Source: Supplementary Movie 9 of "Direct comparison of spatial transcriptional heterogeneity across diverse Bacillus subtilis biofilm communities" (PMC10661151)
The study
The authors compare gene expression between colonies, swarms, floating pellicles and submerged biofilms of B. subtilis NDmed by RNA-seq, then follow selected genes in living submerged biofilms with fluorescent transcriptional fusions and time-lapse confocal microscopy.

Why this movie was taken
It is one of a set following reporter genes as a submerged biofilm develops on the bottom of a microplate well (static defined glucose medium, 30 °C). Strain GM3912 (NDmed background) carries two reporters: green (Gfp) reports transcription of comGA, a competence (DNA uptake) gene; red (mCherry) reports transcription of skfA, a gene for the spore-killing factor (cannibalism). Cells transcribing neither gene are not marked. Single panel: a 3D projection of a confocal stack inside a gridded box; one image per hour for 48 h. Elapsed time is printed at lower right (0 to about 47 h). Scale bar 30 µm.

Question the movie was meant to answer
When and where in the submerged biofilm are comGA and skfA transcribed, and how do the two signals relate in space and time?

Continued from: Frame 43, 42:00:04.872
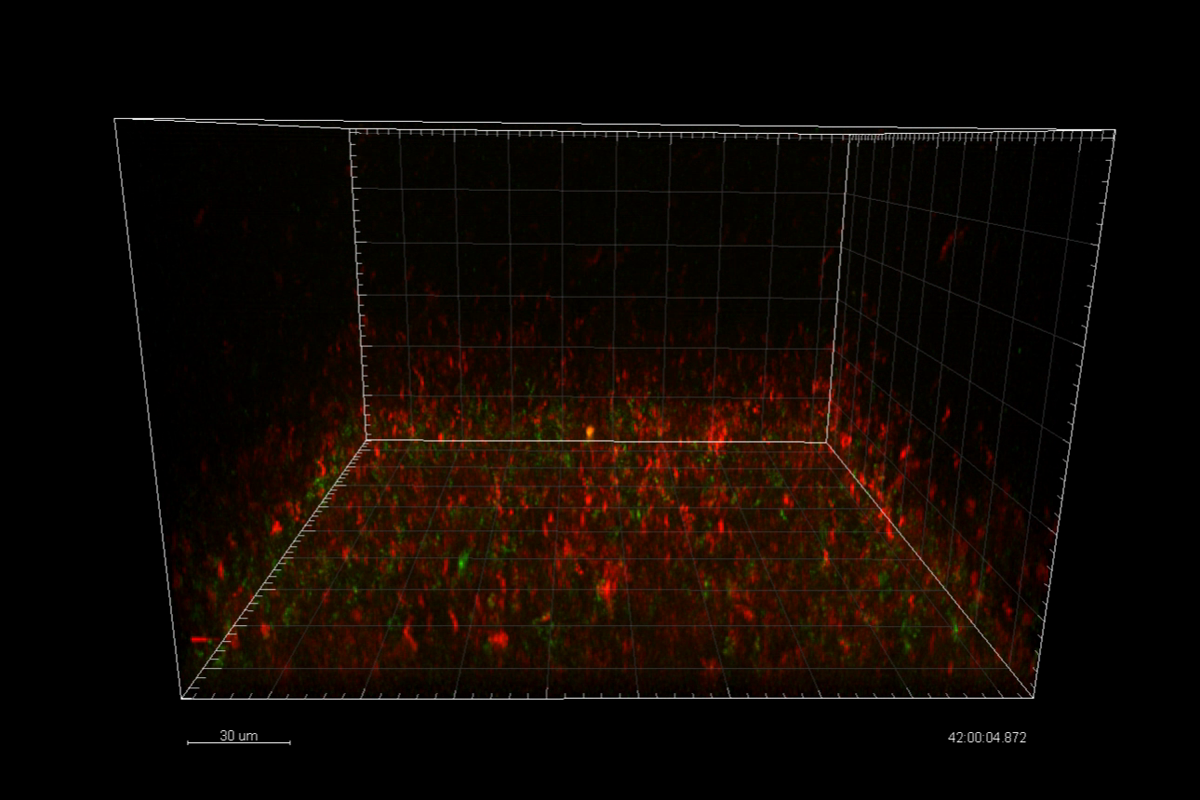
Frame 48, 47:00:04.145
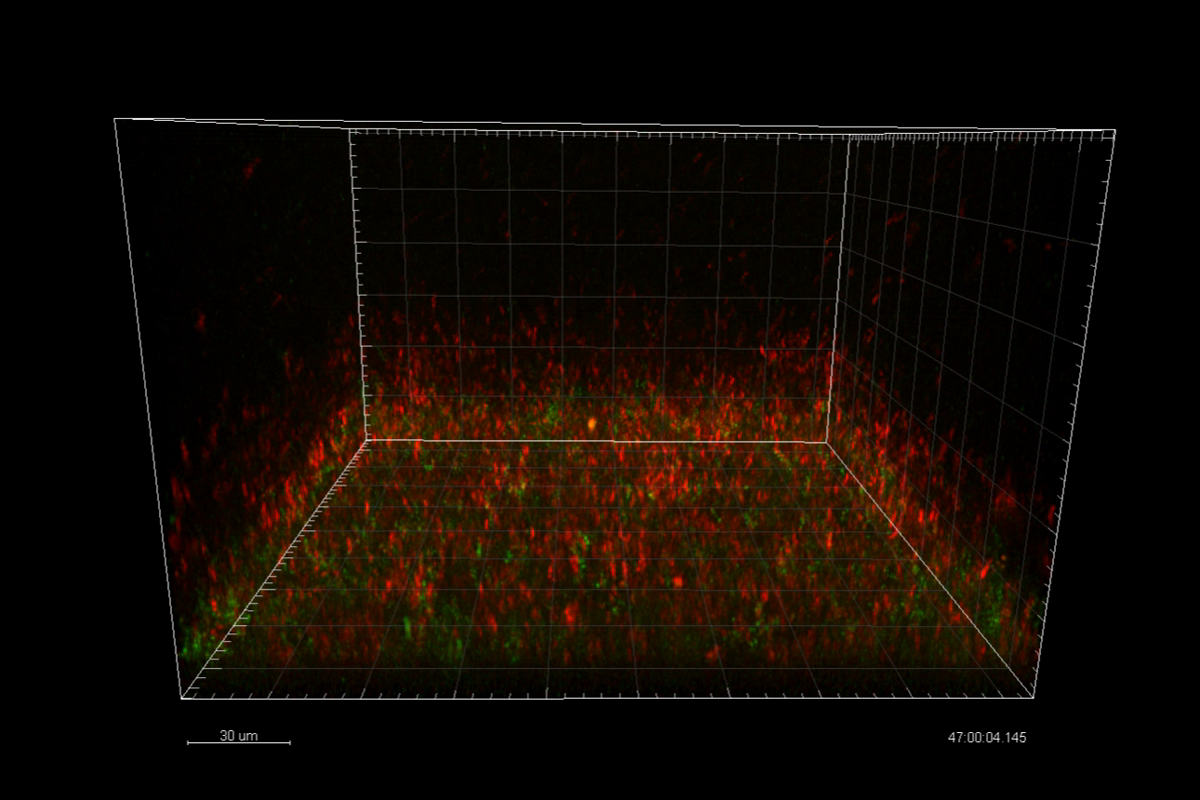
The two programs end the movie on different courses in the same layer. skfA signal on the floor hardly changes after about 44 h, as if most cells there that will switch have done so, although crowding in the projection could hide further cells. It still rises just above the floor, and a few skfA cells reach well into the liquid, where they may be swimming or detached. comGA is now the faster riser on the floor: from 42 to 47 h its mean signal there grows by more than a third, against about 6% for skfA, and the area of clearly Gfp-bright patches roughly triples. The gain is most visible toward the front edge and corners by 46–47 h, partly as a diffuse glow that could be weak expression or autofluorescence.

In other work, low Spo0A~P suffices for skf, and rising Spo0A~P first activates comK and then represses it, leaving the choice of cell to noise in comK (PMC3297582). Shared starvation could therefore produce neighbours with different fates; this is inference. Here the two signals coincide about as often as chance predicts, so neither exclusion nor co-expression is shown.

The original comGA source overlaps skfA signal at 44 h and is unrecognisable by 45 h. Lysis, departure, fading or masking could explain this, so it does not show cannibalism. The dual-signal source stays fixed while its Gfp-channel signal fades slowly. A strain with unrelated reporters in the same study also shows a compact dual-signal object on the floor, which favours debris or an inert cell.

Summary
A still-medium population of B. subtilis builds a surface layer in which genetically identical cells take up different roles. In other work, starvation raises Spo0A~P, which lifts AbrB repression of skf, while crowding and noisy ComK switching turn on competence genes in a minority. For about the first 18–19 h neither program recruited many cells. The few early mCherry-bright cells founded no bright clones; one pair kept its brightness for hours and then vanished within an hour, too fast for dilution by growth. A haze near the floor fits accumulating cells, but unmarked growth could not be seen. From about 19–20 h, skfA-positive cells appeared one by one in many places and multiplied steadily for a day, many staying in place from hour to hour. One intense comGA source appeared between 20 and 21 h, when the floor pattern was also displaced. Wider, weak comGA signal began around 27 h and became common from about 42 h. After 44 h skfA levelled off on the floor but still rose just above it, while comGA kept rising. Deepening starvation acting on variable cells probably explains this sequence, although nutrients and regulators were not measured.

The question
The movie answers this partly. It shows timing fairly clearly: skfA is sparse at 12 h, recruited by 24 h and widespread by 36 h, while comGA follows, scattered at 36 h and much more common at 47 h. Both lie on the floor and in the lower few tens of micrometres, with skfA reaching higher. The signals interleave and mostly do not overlap. Overlap is slightly above chance around 30–36 h and about chance at 42–47 h, so the movie shows shared neighbourhoods but neither exclusion nor co-expression. In colony biofilms, under 12% of cells express comGA, with little overlap with other genes (PMC10469600). Projection limits single-cell assignment, stable reporters hide shut-off, and unmarked cells prevent estimates of fractions. Neither killing nor DNA uptake is visible, so a functional link remains untested.

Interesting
First, detectable comGA cells stay lower than skfA cells at 47 h. Competence may need conditions found near the floor, or skfA cells may detach more readily. I am moderately sure of the pattern, but weak Gfp could be missed higher up. A constitutive third reporter and single-slice counts by height would test it.

Second, the intense comGA source seen at 24 h persisted until about 44 h without founding a clone, losing Gfp signal faster than the dual-signal source. It could be growth-arrested competent cells; confidence is low, because it is one source, may have arrived already bright, and may be debris. Single-cell tracking with a ComK reporter and viability dye would help.

Third, comGA rises late on the floor while skfA there levels off. Competence may open as skfA recruitment saturates, or crowding in the projection may hide further skfA cells. Confidence is moderate for the rates and low for the cause; reporter-free controls, counts on unprojected stacks and a Spo0A~P reporter would separate these.

